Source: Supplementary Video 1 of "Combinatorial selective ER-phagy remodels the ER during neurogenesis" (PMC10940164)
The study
The authors convert human embryonic stem cells (H9) into induced neurons (iNeurons) in culture by switching on NGN2, and test how autophagy of the ER (ER-phagy) and individual ER-phagy receptors act during and after this conversion, using proteomics, reporters and imaging.

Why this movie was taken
To follow an ER-phagy receptor and an autophagosome marker live in axons of day-30 iNeurons (apparently wild type; the caption does not say), transduced with lentiviruses. TEX264-GFP (green) is a receptor in the ER membrane; mCherry-LC3B (magenta) marks autophagic structures but can also be diffuse in the cytosol. Three panels show the same field: merge, TEX264-GFP, mCh-LC3B. Spinning disk confocal; the methods give one image every 30 s for 30 min, but this file has only 10 frames, so it is probably an excerpt. Playback 2 frames per second. Scale bar 10 µm. Any circles are annotations added by the authors.

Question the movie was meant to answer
Where are the receptor and LC3B signals in the projections, and how does each behave over time relative to the other?

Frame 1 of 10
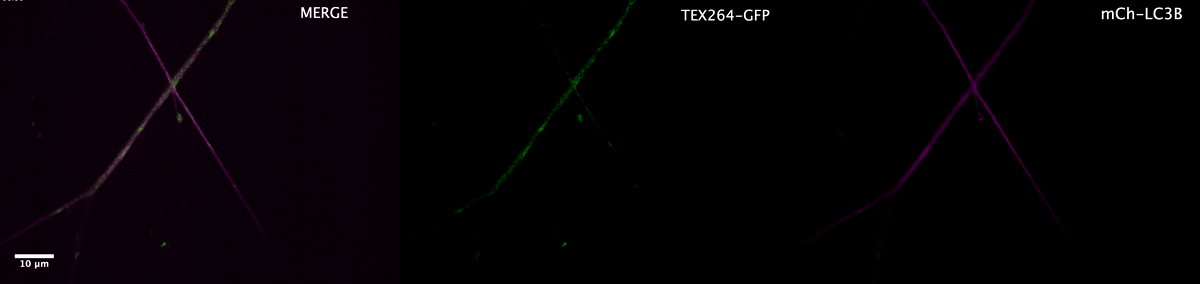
These day-30 iNeurons run an axonal ER, a continuous network of thin tubules along the microtubules that handles calcium and lipids far from the soma. TEX264 sits in that membrane and carries an LC3-binding motif that ER-phagy needs in other cells (PMC12431859). There, it gathers where a growing autophagosome captures a piece of ER. LC3B is cytosolic until it is lipidated onto the autophagosome membrane, when it becomes punctate. In other neurons, axonal autophagosomes form mostly distally and ride dynein toward the soma for degradation (PMC10304398). The movie tests whether the receptor concentrates with LC3B in such structures and whether the two then travel together.

At the start, two projections cross, and the thicker one, possibly a bundle, splits or bends at its lower end. It carries TEX264 along its length in a patchy pattern, with brighter stretches that could be denser ER, receptor clusters or ER already captured. The thinner projection is rich in LC3B but has only faint, broken TEX264, perhaps because the two lentiviruses are expressed unequally between cells. LC3B is largely smooth in both, so most of it appears cytosolic, and no distinct autophagosome stands out in either shaft. A few TEX264-positive spots lie off the main projections. The one beside the crossing sits at the end of a faint LC3B thread and holds a weak LC3B focus, so it may be a small swelling on a side branch with an autophagic structure inside. A single frame cannot show which patches are mobile.

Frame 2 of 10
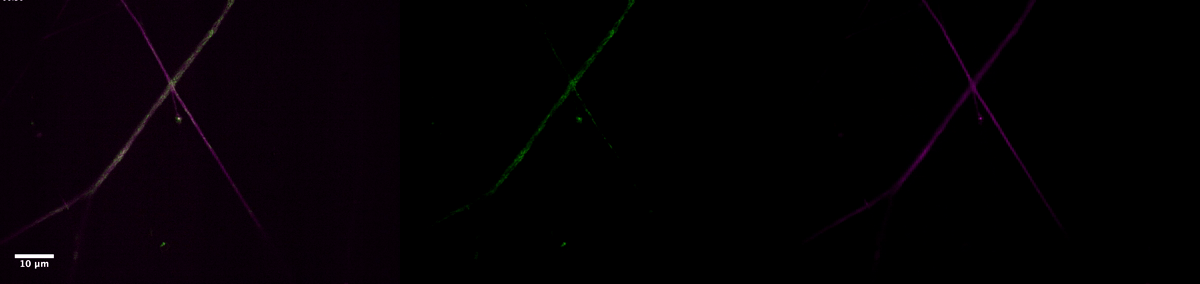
The axonal ER appears to be reshuffling its TEX264 while the LC3B pool around it stays put. In the thicker projection, the receptor's brighter stretches differ in position and strength from the previous frame, with denser patches now at the crossing and further down the shaft, whereas LC3B remains smooth in both projections. This fits ER tubules shifting or receptor-rich membrane moving within a steady cytosol, but one step, nominally 30 s, is too coarse to match patches, and focus drift could alter them too.

The spot beside the crossing is the exception. Its TEX264 is now more compact, and LC3B there looks like a small punctum rather than a faint streak, so both markers coincide. A faint LC3B thread seems to link it to the crossing, so it may sit on a fine side branch. It could be an autophagic structure holding ER, but a small swelling filled with ER and cytosol would look similar. It has barely moved, so there is no sign of transport yet.

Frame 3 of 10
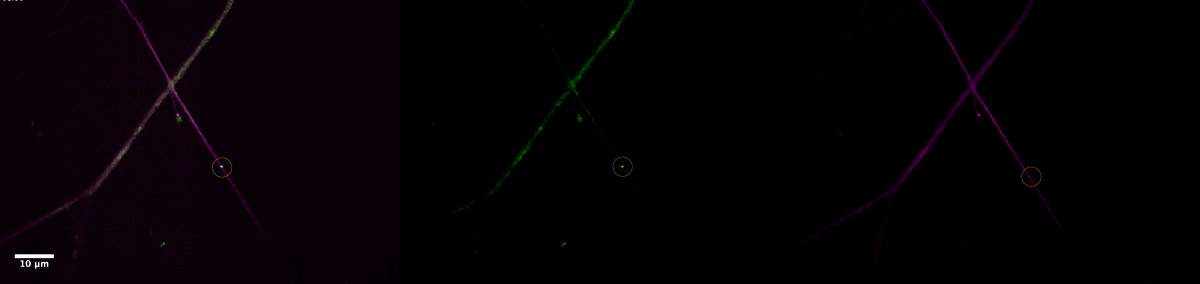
A discrete TEX264-rich structure has appeared in the thinner projection, the first sign of receptor concentrating apart from the continuous axonal ER. The authors circle this compact punctum, much brighter than the faint, broken TEX264 in the same shaft and absent there one frame earlier. It could be captured ER in an autophagosome or later compartment that travelled in between frames, since axonal transport can cover several micrometres in 30 s. Local clustering of receptor or movement into focus would look the same, and its origin and direction are unknown.

LC3B fills the shaft at this position, so the overlap looks strong in the merge, but the LC3B channel shows no equally sharp punctum. Lipidated LC3B may be hidden by the cytosolic pool; its circle lies about 3.5 µm from the TEX264 position.

A second, uncircled autophagic structure is clearer in LC3B. The punctum in the side spot has shifted about 1 µm along the fine branch toward the crossing, to the edge of the TEX264-filled spot, and is still sharp and bright. The spot itself has not moved and its TEX264 looks looser again. This suggests an LC3B-coated structure starting to leave a small receptor-filled swelling, although so short a step could also be local jostling.

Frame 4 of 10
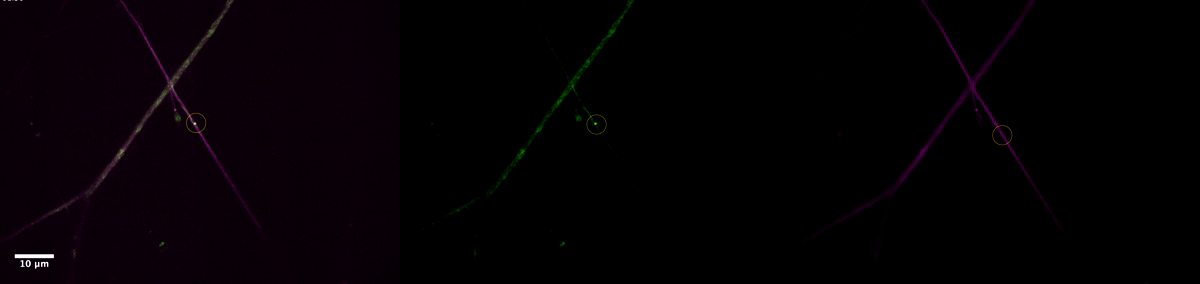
The concentrated TEX264 in the thinner projection behaves like cargo under motor transport. The circled punctum has left its earlier site and sits about 13 µm closer to the crossing, still compact and much brighter than the shaft. If these are the same structure, it averaged roughly 0.4 µm/s over 30 s, comparable to the mean speeds of 0.2-0.3 µm/s reported for retrograde autophagic organelles in mouse cortical axons (PMC11455771). That is too far for diffusion, and it makes the static clustering or focus shift considered earlier less likely. The soma is out of view, so whether this is retrograde is unknown.

A faint TEX264 thread, probably axonal ER, runs along the shaft near the punctum, so the compact structure may be moving past the ER network, though the frames cannot show that it has detached. LC3B is slightly raised at the punctum, but no more than elsewhere in this uneven shaft. Its circle lies about 3.5 µm behind and marks no LC3B punctum. A channel delay would need some 8 s at this speed, so loose annotation is more likely. Joint movement is not yet established.

On the side branch, the LC3B punctum has crept another 1.3 µm toward the crossing and now lies clear of the TEX264-filled spot, with little TEX264 of its own. Two steps the same way suggest that an autophagic structure has left the spot, carrying little tagged receptor.

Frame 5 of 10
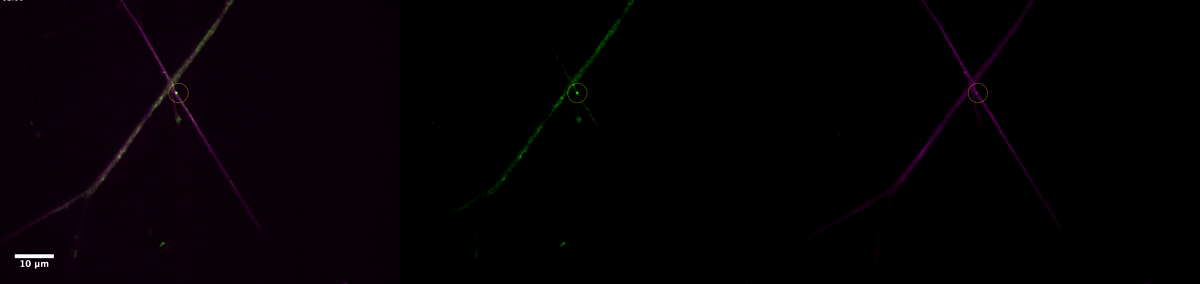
The TEX264-rich structure keeps moving the same way along the thinner projection, and it now visibly carries LC3B, as expected of ER captured in an autophagosome or a later autophagic compartment. It has advanced about 9 µm, a mean of 0.3 µm/s, and sits just short of the crossing, still compact. A sharp LC3B punctum, nearly twice as bright as the shaft usually is there, coincides with it, and the circles align. Cytosolic LC3B alone would not peak at that point. Two steps in one direction fit the mostly one-way travel of axonal autophagosomes seen elsewhere.

The LC3B punctum from the side branch has also gone from its last position. A similarly bright one now sits in the thinner projection just past the crossing, about 6 µm ahead of the TEX264-rich structure and with little TEX264. If it is the same structure, it covered about 10 µm, 0.3 µm/s, after creeping at 0.04 µm/s, as if it had engaged a motor and joined the main shaft. It then heads the same way as the other cargo. If the fine process is a branch of this axon, both are probably moving toward the soma, but that is a guess.

Faint TEX264 threads remain where the circled structure has passed, and the TEX264-filled side spot stays in place, so these structures move past a persisting ER.

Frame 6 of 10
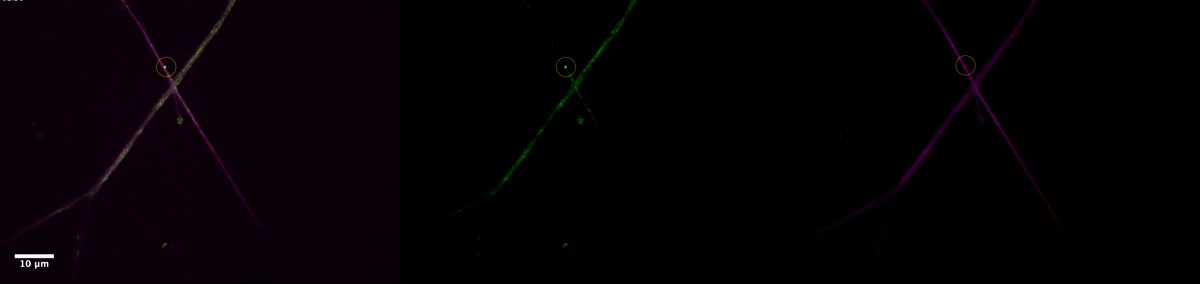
The TEX264-rich structure has carried on through the crossing and stayed in the thinner projection, as expected if it rides that axon's own microtubules. The two projections therefore most likely just overlap here rather than share cytoplasm. It advanced roughly 7.5 µm, a mean of 0.25 µm/s. The averages have fallen over three steps, from about 0.4 to 0.3 to 0.25 µm/s, which could mean slower motion or more unseen pauses, but it has not reversed. That persistence strengthens the case for directed transport. The structure remains compact, so its concentrated membrane holds together as a unit, while patchy TEX264 persists in the shaft behind it.

An LC3B punctum has moved with it and again coincides with the TEX264 peak, about 40% brighter than the shaft usually is there. This is now away from the thicker projection, so receptor and LC3B travel as one structure, as captured ER within an autophagic compartment would.

The LC3B-rich structure that was ahead is no longer distinct. A slight LC3B rise with a trace of TEX264 lies about 8 µm further along, but this stretch of the shaft is LC3B-bright in earlier frames too, so it could be that structure or only uneven axoplasm. Loss of focus or a fast run out of view is also possible.

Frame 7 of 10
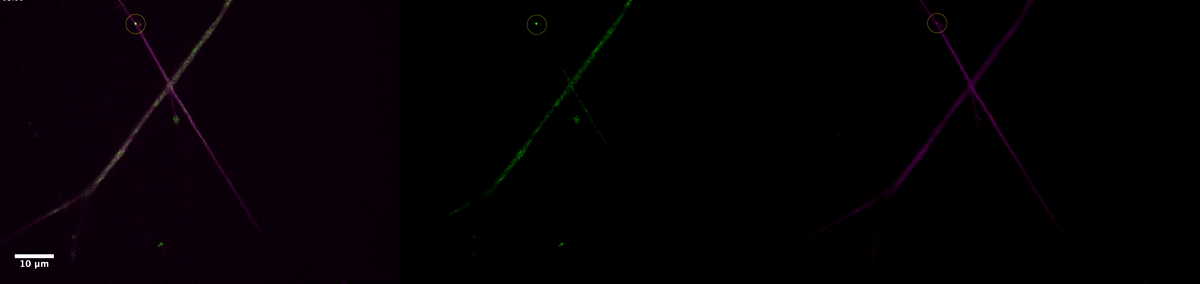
The TEX264-rich structure has sped up again and is still moving the same way along its axon, so the slowing over the last few intervals was not a gradual stop. It covered about 13 µm, a mean of 0.4 µm/s and close to its first step. Brief pauses or obstacles near the crossing could explain the slower stretch, as could chance variation in motor engagement. Four consecutive steps without reversal strongly favour processive transport, probably by one dominant motor type, although polarity remains unproven.

The structure stays compact as it passes a faint neighbouring spot that was already there, so that spot is not a fragment it has shed. Behind it, TEX264 persists as a thin thread through the crossing, consistent with axonal ER left in place.

Its LC3B has come along: a punctum well above the usual LC3B level of this dimmer stretch of shaft again coincides with the TEX264 peak. The two have now matched in three consecutive frames over about 21 µm. Receptor and LC3B therefore move together, which fits ER held in an autophagosome or a later autophagic compartment. Retained GFP suggests that any acidification has not yet quenched it. No other moving LC3B punctum is seen in the shaft.

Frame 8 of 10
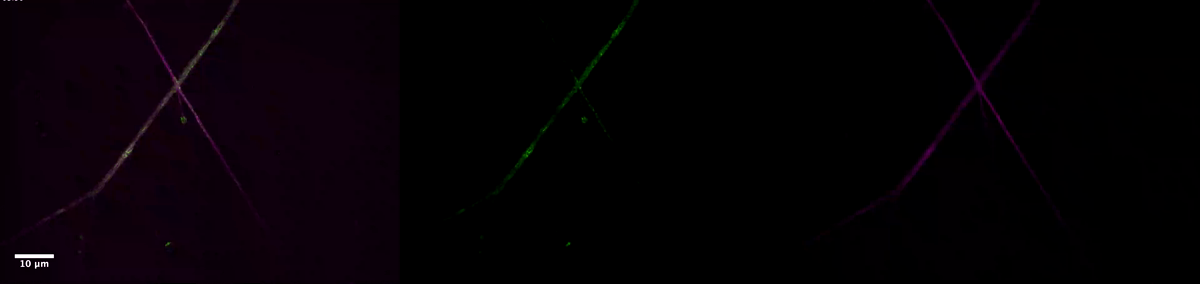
The TEX264-rich structure has most likely travelled out of view, still being transported along its axon. It was last about 7 µm from where the shaft leaves the field, within reach of one nominal 30 s step at its earlier speeds, and both the punctum and the authors' circles are now gone. Abrupt loss of focus or quenching of GFP after fusion with an acidic lysosome could also remove the signal. Quenching should spare mCherry, but no LC3B punctum remains in the visible shaft. The exit itself was not captured.

The axonal ER stays behind: faint, broken TEX264 still runs through the crossing in the thinner projection, and LC3B remains smooth there. Losing the cargo without losing this network supports a discrete structure moving past resident ER. In the thicker projection, dense TEX264 stretches below the crossing persist, so at least some receptor-rich regions are not moving quickly. The whole field shifted about 2 µm, so the side spot's displacement is not transport.

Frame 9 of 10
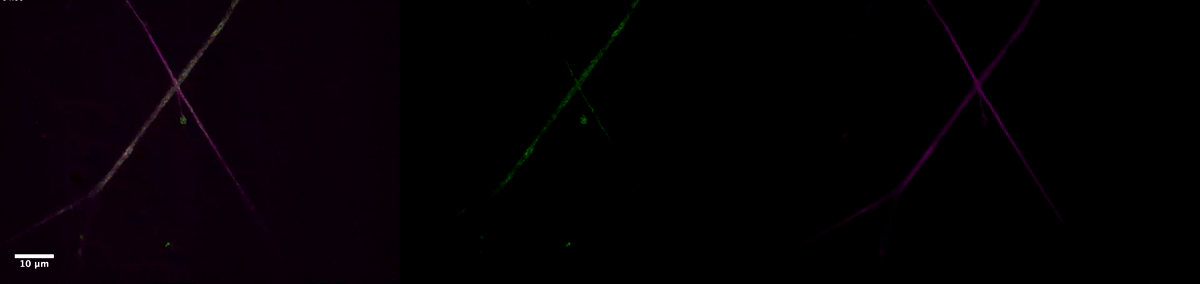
With its fast cargo gone, the thinner axon is back to its resident state: faint ER in a smooth LC3B pool. No compact TEX264-rich or LC3B-rich structure has returned or followed, and the circles are still absent. This supports a run that continued out of view over a pause and return, although one more 30 s step cannot exclude a later reversal. TEX264 now forms a more continuous thread through the crossing, probably axonal ER seen in better focus rather than newly delivered membrane. Further along this shaft, a faint TEX264-containing stretch has hardly moved, unlike the cargo.

In the thicker projection, the dense TEX264 stretch below the crossing also persists in place, while finer patches change, as expected of ER remodelling locally without net transport. The side spot has become brighter and more filled, yet it still lacks the LC3B punctum that left it earlier. Its TEX264 therefore did not leave with that structure and remains as a resident pool, probably ER in a small swelling, with no sign of a new autophagic structure forming there.

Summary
These axons hold a continuous but patchy axonal ER, and compact autophagic structures move past it. In other cells, TEX264 binds lipidated LC3 and gathers where autophagosomes capture ER; in other neurons, such autophagosomes travel by motor along microtubules toward the soma (PMC10304398).

The partly cut-off clock steps by 30 s. At 0-0.5 min (frames 1-2), TEX264 marked mainly ER in the thicker projection, and LC3B was smooth in both shafts, with a punctum only in the TEX264-filled side spot. At 1 min (frame 3), a bright TEX264 punctum appeared in the thinner projection. By 3 min (frame 7) it had covered about 43 µm in one direction, averaging 0.36 µm/s, slowing near the crossing and then speeding up; an LC3B punctum coincided with it from 2 to 3 min (frames 5-7). Meanwhile, the LC3B punctum crept out of the side spot (frames 3-4). It most likely reached the thinner projection past the crossing by 2 min (frame 5) and was then lost. By 3.5 min (frame 8) the TEX264 structure had gone, most likely out of view, and neither was seen again up to 4.5 min (frame 10). Faint axonal ER, smooth LC3B and the dense stretches in the thicker projection remained. This fits motor transport of captured ER, but the movie shows neither its capture nor its degradation.

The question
Largely yes. TEX264 lies along both projections, strongly in the thicker one and faintly in the thinner, and in one mobile punctum. LC3B is mostly smooth, as expected of a cytosolic pool, but also forms two moving puncta. One coincides with the TEX264 punctum in frames 5-7 and moves with it for about 21 µm, about 1.4 to 1.8 times the usual LC3B level of the shaft. In frames 3 and 4 LC3B was not distinct there, and its circle lay about 3.5 µm away, so co-movement is shown for the later part of the run only. The other LC3B punctum has little TEX264, so autophagic structures here need not be receptor-rich. Both head the same way along the thinner projection. With so few structures and no soma in view, neither their frequency nor a retrograde direction can be established.

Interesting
1. The TEX264 structure averaged about 0.4, 0.3, 0.25, then 0.4 µm/s, slowest around the crossing. The contact could hinder transport, or the motors could simply pause. The slowing is fairly clear; its link to the crossing is a guess from one run. Imaging many runs at 1-2 frames per second, with microtubules labelled, would test it.

2. Dense TEX264 stretches in the thicker projection stay put for minutes. They could be ER-rich swellings, receptor clusters or stalled autophagosomes. Their persistence is fairly certain; their identity is not. A general ER marker, an LC3-binding mutant of TEX264 and correlative electron microscopy would separate these.

3. An LC3B punctum leaves the side spot, about 1 µm per frame at first and then about 10 µm in one frame, while the spot's TEX264 stays. This may be an autophagosome leaving an ER-filled swelling and engaging a motor; another movie of this study shows a TEX264- and LC3B-positive punctum leaving a swelling. The departure is fairly certain, but the jump across the crossing rests on one 30 s gap. If the process is a branch of the thinner axon, both structures are probably moving toward the soma. Faster imaging with a membrane dye, a polarity marker and WIPI2 would test this.

